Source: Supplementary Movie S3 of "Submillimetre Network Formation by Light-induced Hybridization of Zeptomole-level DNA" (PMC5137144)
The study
The authors focus an infrared laser into a small droplet containing DNA-coated gold nanoparticles and short target DNA, and test how the light affects the particles and DNA pairing. There are no cells; the DNA is synthetic.

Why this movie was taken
It is the fully complementary case in a set of four target sequences. Two kinds of 30-nm gold particle, each carrying 12-base poly-T probe DNA, are mixed with a 24-base poly-A target (AAAA, 100 pM) in phosphate buffer on a coverslip. Single colour bright-field transmission view, 100x oil objective, CCD camera at 15 frames/s; no fluorescent marker. The 1064 nm laser (43 mW after the objective, spot about 1 µm) is focused near the air-liquid interface, 37.5 µm from the droplet edge and 24 µm above the coverslip. In this protocol a first irradiation precedes the recorded one, on the opposite side of the droplet. Recording starts with laser irradiation; the protocol is 2.5 min on, then 0.5 min off. No clock or scale bar seen in the frames supplied.

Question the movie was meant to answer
What, if anything, changes in the droplet during laser irradiation with this target DNA, where and when?

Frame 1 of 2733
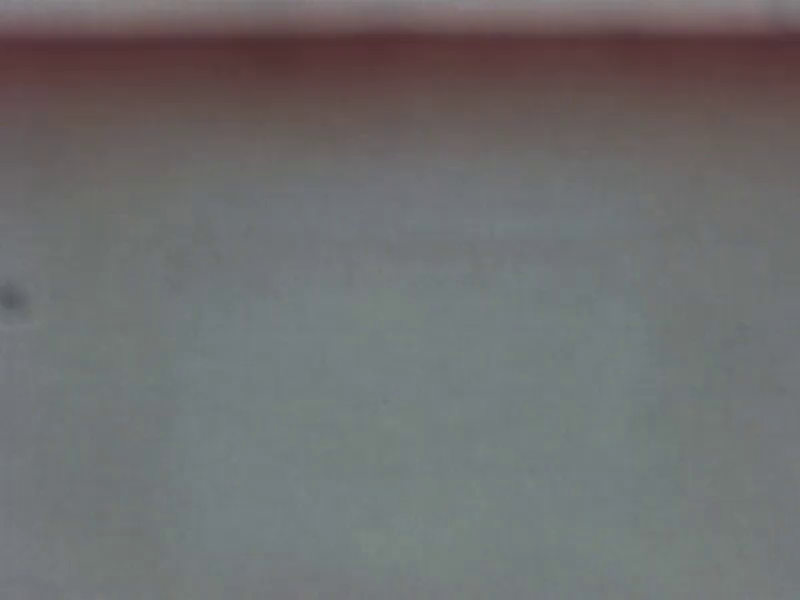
The system is a cell-free DNA-pairing reaction in a drying droplet. Gold particles 30 nm across carry 12-base poly-T strands, and each 24-base poly-A target is long enough to pair with two of them, so it can bridge neighbouring particles. The poly-T probes cannot pair with each other, so specific linking needs the target. At 100 pM such encounters are rare by diffusion alone, and all-A·T 12-base duplexes are individually weak, although many bridges between two particles can hold them together. The experiment asks whether focused infrared light, by optical force, by heating and the flow it drives, or by both, gathers particles and target so that pairing produces a visible assembly. Heating could also melt these duplexes, so more light need not mean more pairing.

At the start of irradiation the interior looks uniform, with no assembly resolved; single particles are too small to be seen individually here. A strongly absorbing band lines the droplet edge and fades inward. It absorbs mid-visible light about three times as strongly as long-wavelength light, as dispersed, uncoupled gold does. It probably reflects gold carried to the rim by evaporation, as in other drying colloids, though refraction at the curved edge may contribute. The one dark speck away from the rim recurs at the same place in the companion movies, so it is dirt in the optics, not gold.

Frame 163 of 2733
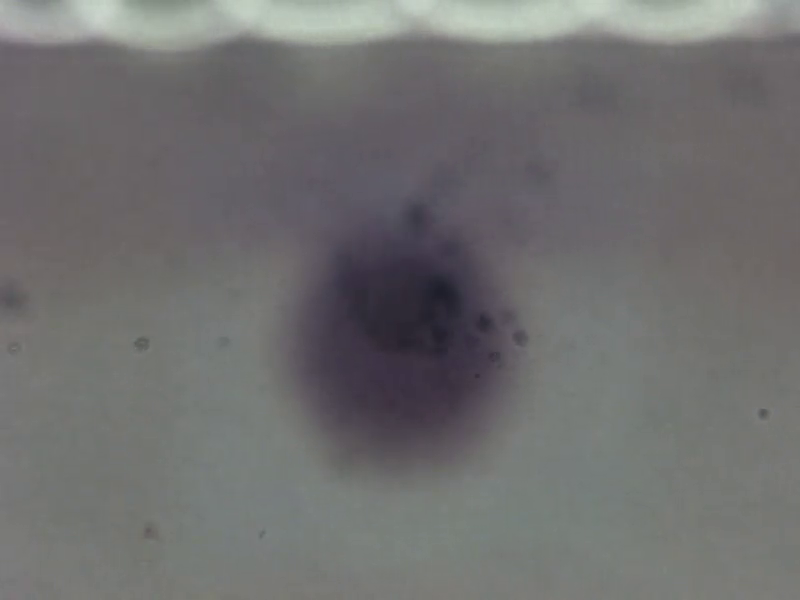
Laser-driven transport is gathering gold around the focus faster than diffusion could, probably through flow set up by photothermal heating, with optical force helping locally. Within about 2 s, compact dark aggregates appear in the previously clear interior while the rim band is still intact, so the first clusters probably form from nearby particles or small pre-existing aggregates. By about 4 s the band empties beside the focus, and the gap widens sideways until little remains by 11 s. This supports the rim band being mainly mobile gold rather than edge refraction. Meanwhile a diffuse absorbing cloud grows around a darker core, as separate clusters shift and turn over around it.

The cloud's absorption looks shifted from that of the rim gold, suggesting plasmon coupling between closely packed particles. Poly-A bridging would explain this, probably in cooler fluid away from the focus, but crowding or heat-induced aggregation could too; this movie alone cannot separate them. The bright scallops along the edge may be vapour condensing outside it.

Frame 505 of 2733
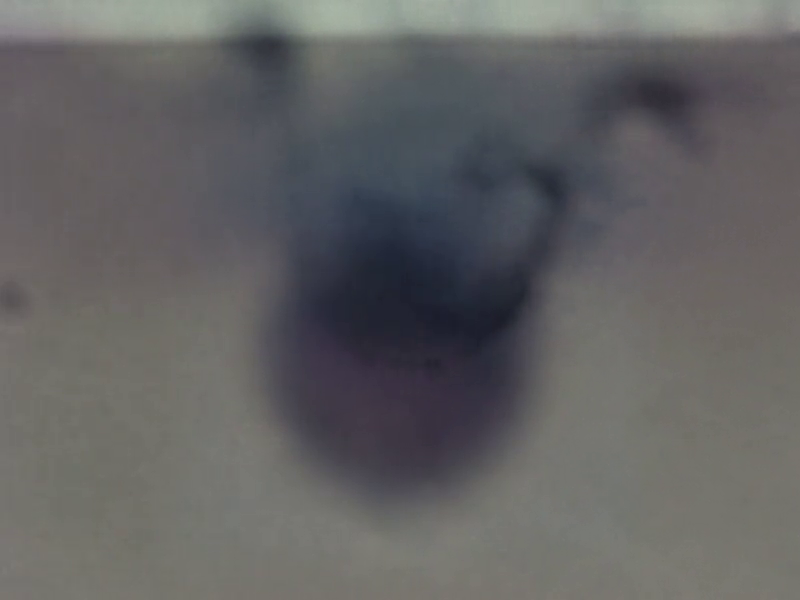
Gold aggregation is continuing, and the assembly is becoming polarised rather than simply growing. From about 18 to 22 s, the cloud's edge-facing half shifts its absorption further, while the inward half keeps its earlier tint. A strongly shifted plume then spreads toward the droplet edge. Particles probably enter dispersed or weakly coupled, pack together near the focus and leave as aggregates in the laser-driven flow. Stronger coupling fits more poly-A bridges, though heat-driven aggregation remains possible. In another DNA-gold system, clustering shifts absorption toward the infrared and so increases laser heating (PMC11240255); the same feedback could strengthen the flow here.

The aggregates are cohesive but fragile, and some recirculate. From about 22 s a compact, opaque cluster passes back and forth on one flank between the focused inward side and the blurred edge-facing side, as a convection roll would carry it; by 25 to 26 s it, or a similar cluster, is in several pieces. By 30 s a dark mass lies near the rim on that side, reaching it by 34 s. Opposite, a ragged mass gives way to a curved strand and a separate clump nearer the edge, as expected if flow stretches a linked network. The focus thus seems to act as a collection, recirculation and export site, with the outside scallops, probably condensate, merging into a continuous band.

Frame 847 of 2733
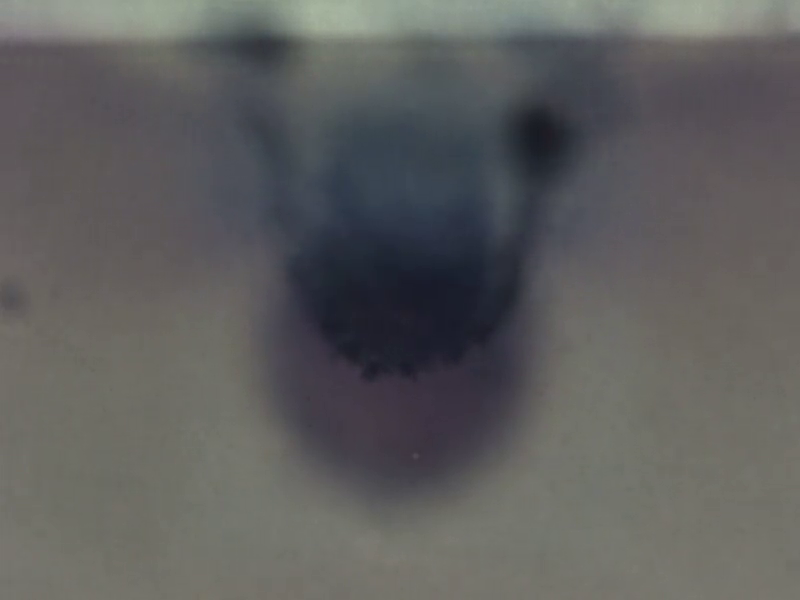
Gold is now being retained as well as exported: the assembly is consolidating into a cohesive, anchored body. From about 34 to 41 s export continues, and the detached clump is carried sideways along the rim and out of view. The strand then collects a new clump at its outer end, which darkens and stays nearly stationary from about 45 to 56 s, still tethered to the core. The tether, a stagnation point in the flow, or both could hold it. A fainter strand forms on the opposite flank, suggesting paired circulation around the focus.

Sharp arcs come and go at the core's inward border until, by 56 s, a granular front has advanced about 10 µm from the focus, across the diffuse inward half. Aggregates probably add there faster than flow strips them away. The inward half itself hardly changes in extent or absorption over this interval, so it may be a settled layer rather than gold streaming in. Firm attachment under flow fits many poly-A bridges acting together, but fused or heat-aggregated gold could look similar.

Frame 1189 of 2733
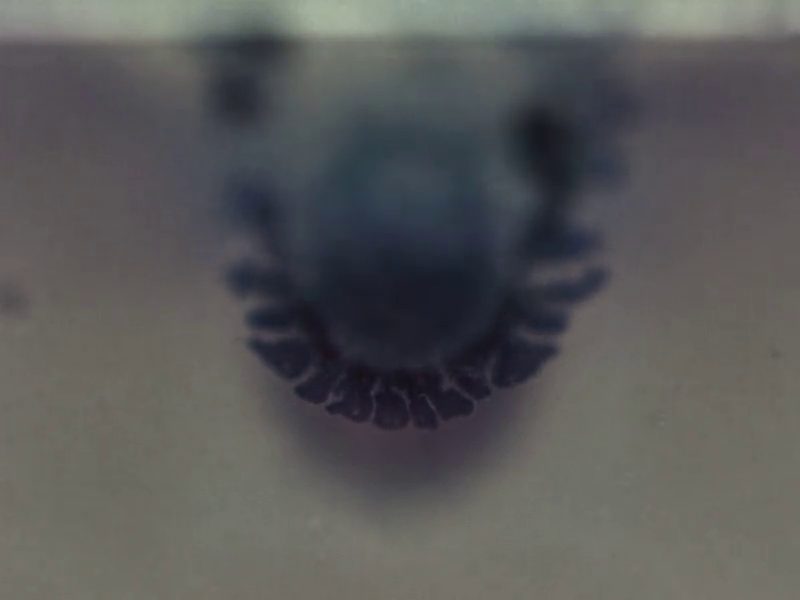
Captured gold is now building a lobed solid-like assembly that grows outward against the supply. From about 56 to 60 s the granular front breaks into small buds. By 68 s these have become radial lobes around the inward border and both flanks, and by 79 s the lobes are broader wedges separated by narrow clear clefts. Tips probably intercept incoming particles first and starve the clefts, as in transport-limited aggregation. Since the lobes start as separate buds, growth explains them better than late cracking of a continuous sheet. Their compact form suggests particles rearrange after contact, perhaps because weak A·T bridges break and re-form near their melting point.

The inward front advances fastest early, then slows, while the flank lobes keep lengthening. The outer limit of the weakly coupled cloud barely moves, so the advancing lobes narrow it. The anchored clump persists as its tether thickens. This durable growth fits target bridging, but non-specific aggregation is not excluded.

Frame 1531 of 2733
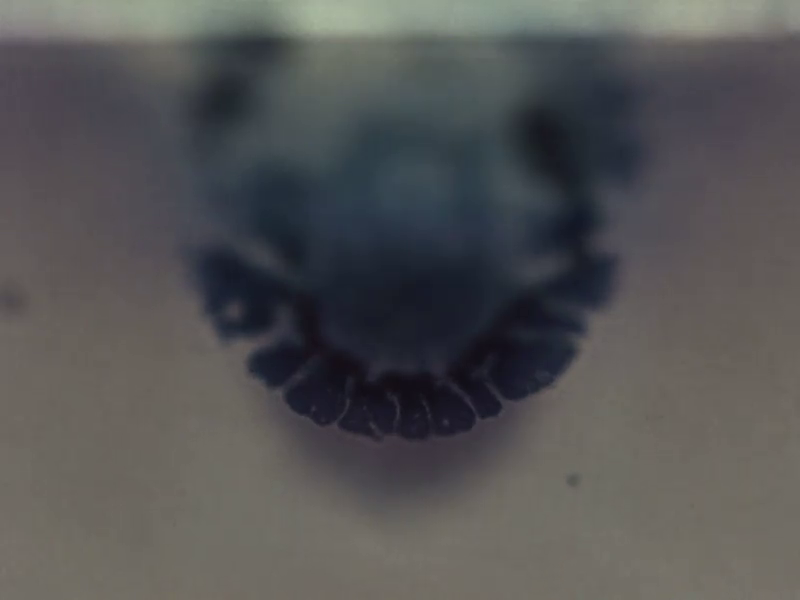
The lobed gold assembly is now coarsening and rearranging mechanically more than its inward front is advancing. Between about 79 and 83 s, a lobe on the flank opposite the tethered clump separates from most of its base and joins its neighbour, opening a clear gap beside the core. The joined piece holds together and by 91 s has a persistent hole, either an enclosed cleft or a spot where the gold thinned. Lobes thus behave as cohesive bodies that flow or uneven growth can shift, so some clefts are mechanical, not solely starved of particles as I suggested earlier.

Elsewhere, the inward lobes become fewer and wider, and on the tethered side separate fingers fill into a broad wedge. The inward front gains only about 2 µm in 23 s, yet the gold's total absorption keeps rising at about its earlier rate. Gold is therefore still arriving, partly widening the flanks and partly filling and thickening the lobes. The weakly coupled cloud ahead shows no matching loss, so it is not clearly the source. Re-forming A·T bridges could weld touching lobes, but non-specific gold contacts could too.

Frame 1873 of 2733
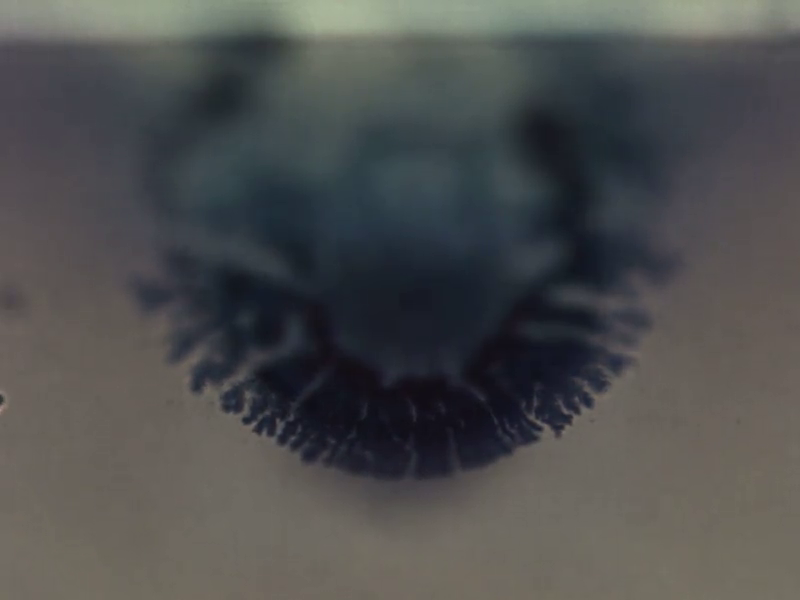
The assembly has returned from coarsening to outward growth, and its growth mode has changed from rounded lobes to branching. At about 106 s the front is still mostly smooth; by 110 s fine teeth appear on the flanks, and by 125 s these have lengthened and split into fringes. The inward front advances by nearly 6 µm and bears short teeth of its own at about 112 to 118 s, but these merge into a smoother, compact margin. Branches on the flanks stay open instead.

Protruding tips may intercept particles first where supply is scarce, or cooler fluid farther from the focus may make A·T bridges less reversible, fixing particles where they land. Both are guesses, and irreversible non-specific sticking could branch similarly.

The weakly coupled cloud ahead of the inward front does not thin: its absorption at any one place stays the same until the lobes cover it. It is blurred where the lobes are sharp, so it is probably a settled layer at another height that the lobes grow over, rather than a reserve they consume. The older core and tethered clump largely persist, so most new growth is at the periphery.

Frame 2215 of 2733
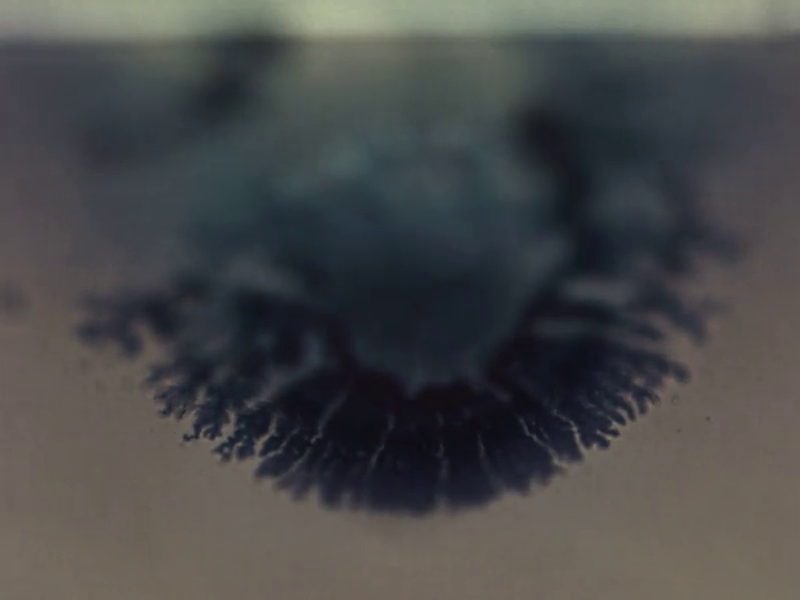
Under continued irradiation, the assembly keeps adding gold at its periphery at a steady rate. From about 125 to 148 s the inward front advances by roughly 5 µm, the outermost flank branches reach further, and the gold's total absorption climbs about as fast as before. By about 145 s the front has covered the weakly coupled cloud out to its limit and it does not slow on passing beyond. Growth therefore does not depend on that cloud; it probably draws on gold carried in from the wider droplet.

The inward margin turns scalloped as it passes this limit, but similar teeth came and went while it still lay over the cloud, so this does not show that scarce supply causes branching. Older clefts persist and some lengthen with the front, so captured gold largely stays where it lands. Small specks appear near the flank tips, so some gold may arrive as preformed clusters.

The edge-facing side remains mobile: around 133 to 136 s, faint material on the flank opposite the tethered clump drifts outward. From about 142 s bright patches gather into an arch over the edge-facing side of the core, possibly the margin of a bubble or a gold skin bulging at the liquid surface. Poly-A bridging fits durable capture, but irreversible non-specific sticking still does too.

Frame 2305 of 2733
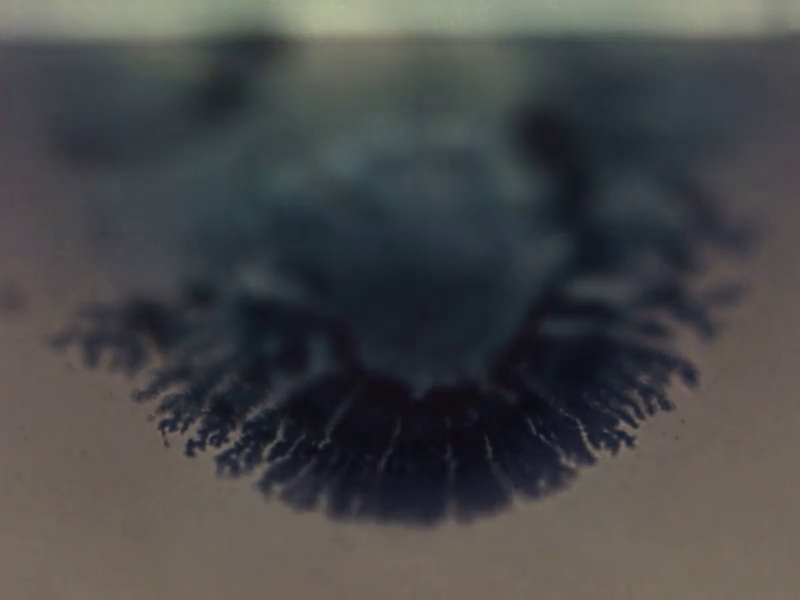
The assembly is still capturing gold at its tips, at much the same pace as before, although this interval spans the planned switch-off at about 150 s. The inward front gains roughly 1.5 µm, using the earlier focus-to-edge estimate, and the branched flanks spread further, most on the side opposite the tethered clump. Inner clefts stay in place while branch ends lengthen, so this is addition at the periphery rather than swelling of the whole body. Small specks pass near that flank, and by about 153 s some lie against its outer tips, possibly preformed clusters being caught.

No pause, recoil or dispersal marks 150 s. Optical force would vanish at once and local heating within about a second, so either the light is still on or residual transport, such as evaporation-driven flow, suffices. If it is off, cooling should stabilise A·T bridges, but it would leave non-specifically fused gold intact too. Persistence alone therefore cannot identify the linkage.

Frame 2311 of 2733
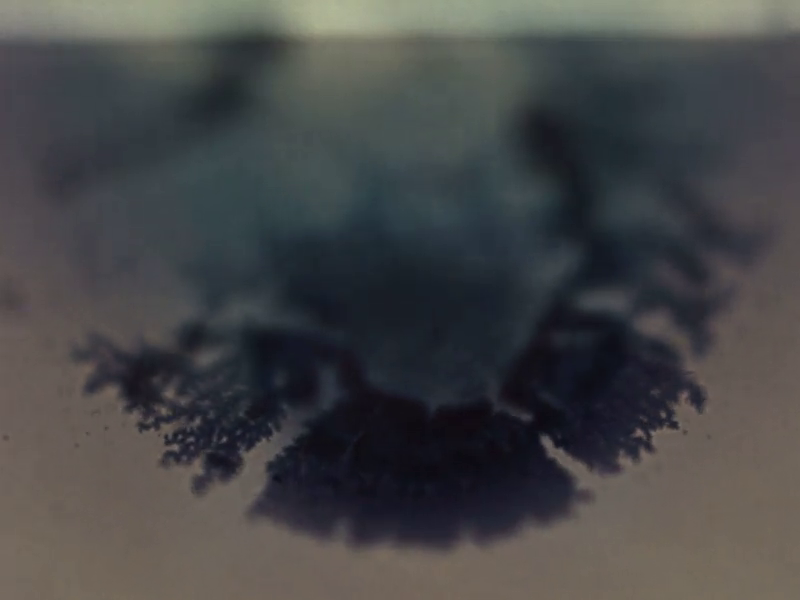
The gold assembly has abruptly failed and rearranged as a mechanical body. Within about 0.4 s, and mostly within the first 0.3 s, its central lobes close their radial clefts and become one block, while wide gaps open between that block and the two flank fans. The central front also shifts inward by about 3 to 4 µm, and the fan on the tethered clump's opposite side draws its tips back toward the core. The bright arch on the core's edge-facing side vanishes at the same moment. Growth gained about 1.5 µm over the previous 6 s, so this is displacement of existing gold.

Such synchronous motion fits a sudden loss of the force balance holding the lobes spread, most simply laser switch-off near 153.7 s. Companion movies with two other targets reorganise abruptly within about 0.3 s of the same recorded time, which makes a spontaneous rupture unlikely. Flow toward the focus would then collapse, and so would any laser-heated bubble or bulging skin behind the arch; either could release the lobes. Each piece moves coherently and keeps its branches, so cohesion outlasts the jolt. Closed clefts may only be touching or overlapping; new A·T bridging is unproven.

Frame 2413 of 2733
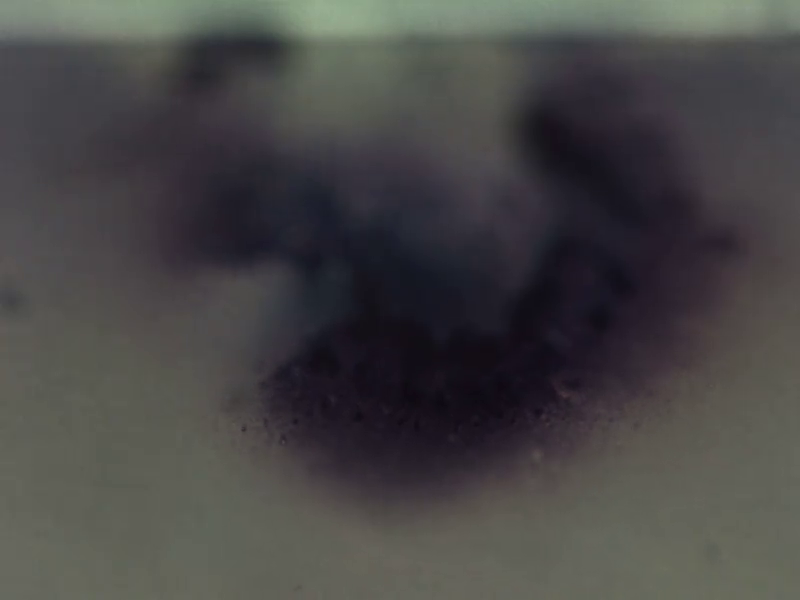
The assembly is losing close packing from its margins. From about 154 to 157 s the fan opposite the tethered clump swings toward the droplet edge and sheds a fragment, while the central block keeps a defined outline. By about 158.5 s the branches have faded, and a weakly coupled halo replaces the edges of the block and the other flank, erasing the lobes and clefts. Some specks within it stay sharp, so defocus alone cannot explain the blur.

The gold is loosening rather than disappearing: over this interval its total mid-visible absorption stays nearly constant, while its long-wavelength absorption, which reports close coupling, falls by about 30%. The halo does not spread far. Its inward limit retreats by about 5 µm, approaching the outline of the weakly coupled cloud that the lobes had covered, so part of it is probably that older layer coming back into view.

If the laser is off, flow no longer compacts the gold, so the outer growth was probably packed or weakly linked. That counts against my suggestion of irreversible sticking there, and against cooling-stabilised poly-A bridges. Short A·T duplexes could still unbind where bridges are few. The dark core and tethered clump persist and may be more strongly linked, by DNA or otherwise.

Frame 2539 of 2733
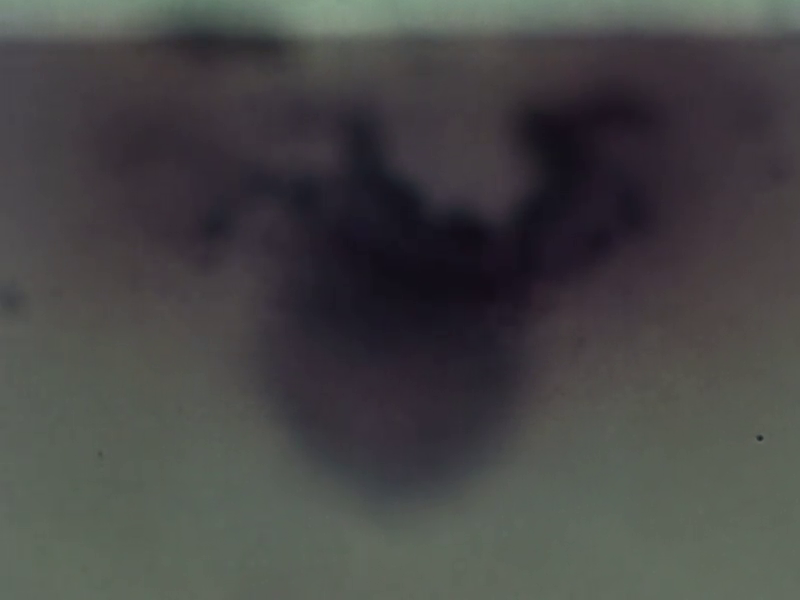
With flow toward the focus apparently gone, the assembly is relaxing edgeward. From about 161 to 166 s, the strongly coupled core closes roughly a third of its distance to the rim, then slows. It remains joined to the flank bearing the tethered clump, while thin strands emerge on the other side, so cohesion persists there. A dark fragment beyond those strands reaches the rim by about 162 s and stays.

A weakly coupled tint fills the depleted zone beside the rim, probably released gold carried back by evaporation-driven flow, as when the original band formed. Long-wavelength absorption keeps falling while mid-visible absorption hardly changes, so closely packed gold is still loosening.

On the inward side, the retreating core uncovers a rounded diffuse body whose outer limit barely shifts. That limit matches, to within a fraction of a micrometre, that of the weakly coupled cloud before the lobes grew over it. The body is therefore probably that same cloud, persisting as a settled layer, and not gold newly dispersed from the lobes; free 30-nm particles should have spread several micrometres in this time. The lobes' own sharp specks disappear while a separate speck stays sharp, so that material has loosened, left the focal plane, or both. Poly-A bridging fits the cohesive core, but remains unproven.

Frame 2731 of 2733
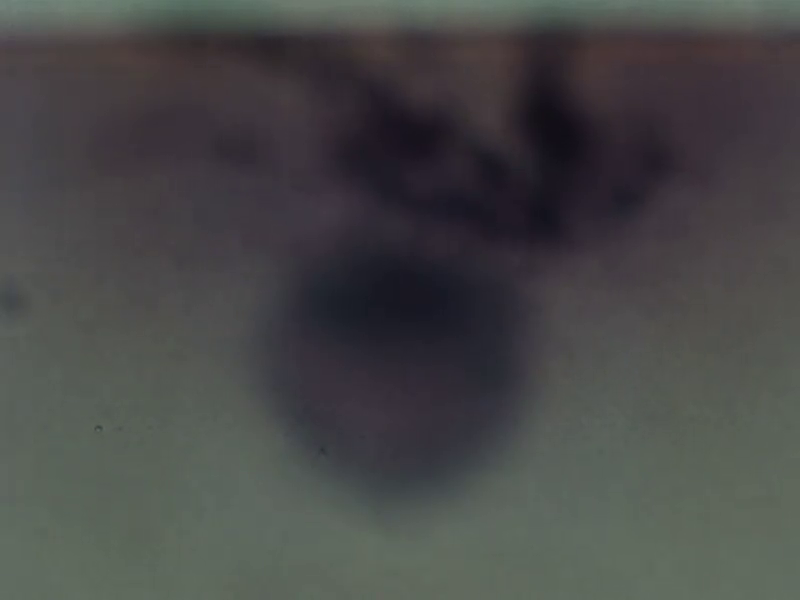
With the light presumably off, the gold resolves into two bodies that behave differently. From about 169 to 182 s, a cohesive network creeps a few micrometres toward the rim. Clear spaces open within it, one arm extends to the rim beside the tethered clump, and on the opposite flank a strand joins the fragment already held there. Evaporation-driven flow probably pulls it and feeds the strengthening rim tint.

Behind it, the rounded body stays put, and by about 176 s a paler gap separates its dark cap from the network. Part of the former core's darkness was therefore overlap. The body keeps the outline that the weakly coupled cloud already had during the first minute, which rules against mostly free particles. Linked or adsorbed gold is probably held at the air-liquid surface or coverslip, out of focus. The loss of close coupling has almost stopped, so what remains is the more stable gold.

Thus irradiation gathered gold into material that only partly outlasts the light: about half of the peak strongly absorbing area remains. The surviving network is consistent with poly-A bridging, but only comparison with mismatched targets can test that specificity.

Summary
Gold particles carrying poly-T can be bridged by poly-A, and irradiation concentrates these scarce partners, probably through photothermal flow with local optical force. Gold first lines the droplet rim. From about 2 to 11 s it leaves the rim beside the focus as clusters and a cloud form. By 22 s the edge-facing part shows stronger plasmon coupling and exports aggregates, some of which recirculate; from 34 to 56 s a tethered clump and granular front persist. Buds become lobes by 79 s, then coarsen. Branching begins near 110 s, and the assembly widens until about 153.7 s, reaching roughly 95 µm. Gold accumulates steadily throughout, while the cloud beside the focus stays as a fixed layer that the lobes grow over. An abrupt rearrangement then marks probable laser switch-off. The lobes lose close packing within seconds, a cohesive network creeps toward the rim, and the fixed cloud reappears as a rounded body that remains at 182 s. Poly-A bridging fits the surviving cohesion, but the outer growth seems to have needed the light.

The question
The movie clearly answers what changes, where and when: gold aggregates appear within seconds, gather around the focus and grow for about 150 s into a large, branched assembly. Frames 1, 847 and 1873 show this growth, and frame 2311 shows the assembly just after its abrupt rearrangement. Frame 2731 shows cohesive material still present, although the sharp lobes have gone.

This movie alone only partly addresses DNA pairing, because no duplex is measured, but the companion movies add the comparison. Strongly absorbing gold inside the droplet exceeds 100 µm² at about 4 s with AAAA, 12 s with AATT and 65 s with TATA, and never does so with TTTT. At 150 s it covers about 2300, 1900, 1200 and 10 µm². That order follows how well each target can bridge poly-T, so it supports sequence-dependent assembly. There is only one movie per target, and starting rim density and interior differ between them. Fully mismatched TTTT still gives aggregates and a faint branched network late on, so non-specific aggregation also occurs. Heat, flow and optical force are not separated.

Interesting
First, assembly may reinforce itself. Rim gold stays largely in place with TTTT until late, and condensate outside the droplet appears only once dark gold gathers at the focus. Clustering shifts absorption toward the infrared in another DNA-gold system and increases heating (PMC11240255), so a modest difference in pairing could become a large difference in transport. Moderately sure; temperature mapping and tracer particles at matched gold density would test it.

Second, the final rounded body matches the outer limit of the cloud in frame 847, and the cloud's absorption stays constant until the lobes cover it. It is therefore a settled layer at another height, not a supply being used up, so depletion of that cloud cannot explain the change from lobes to branches. Fairly sure of the layer, unsure what causes branching; focal stacks and varied particle concentration would help.

Third, the lobes close their clefts within about 0.4 s as a bright arch on the core vanishes, and sharp reorganisations occur near the same time with AATT and TATA. Long-wavelength absorption then falls by about 30% in 7 s with mid-visible absorption nearly unchanged, so packed gold loosens as the light goes off. Cooling should have strengthened A·T bridges, so flow, optical force or a laser-heated bubble probably held the outer lobes. Fairly sure of the loosening, unsure of the holding force; record laser power and image from the side, then warm the remnants through duplex melting to see whether DNA holds them.

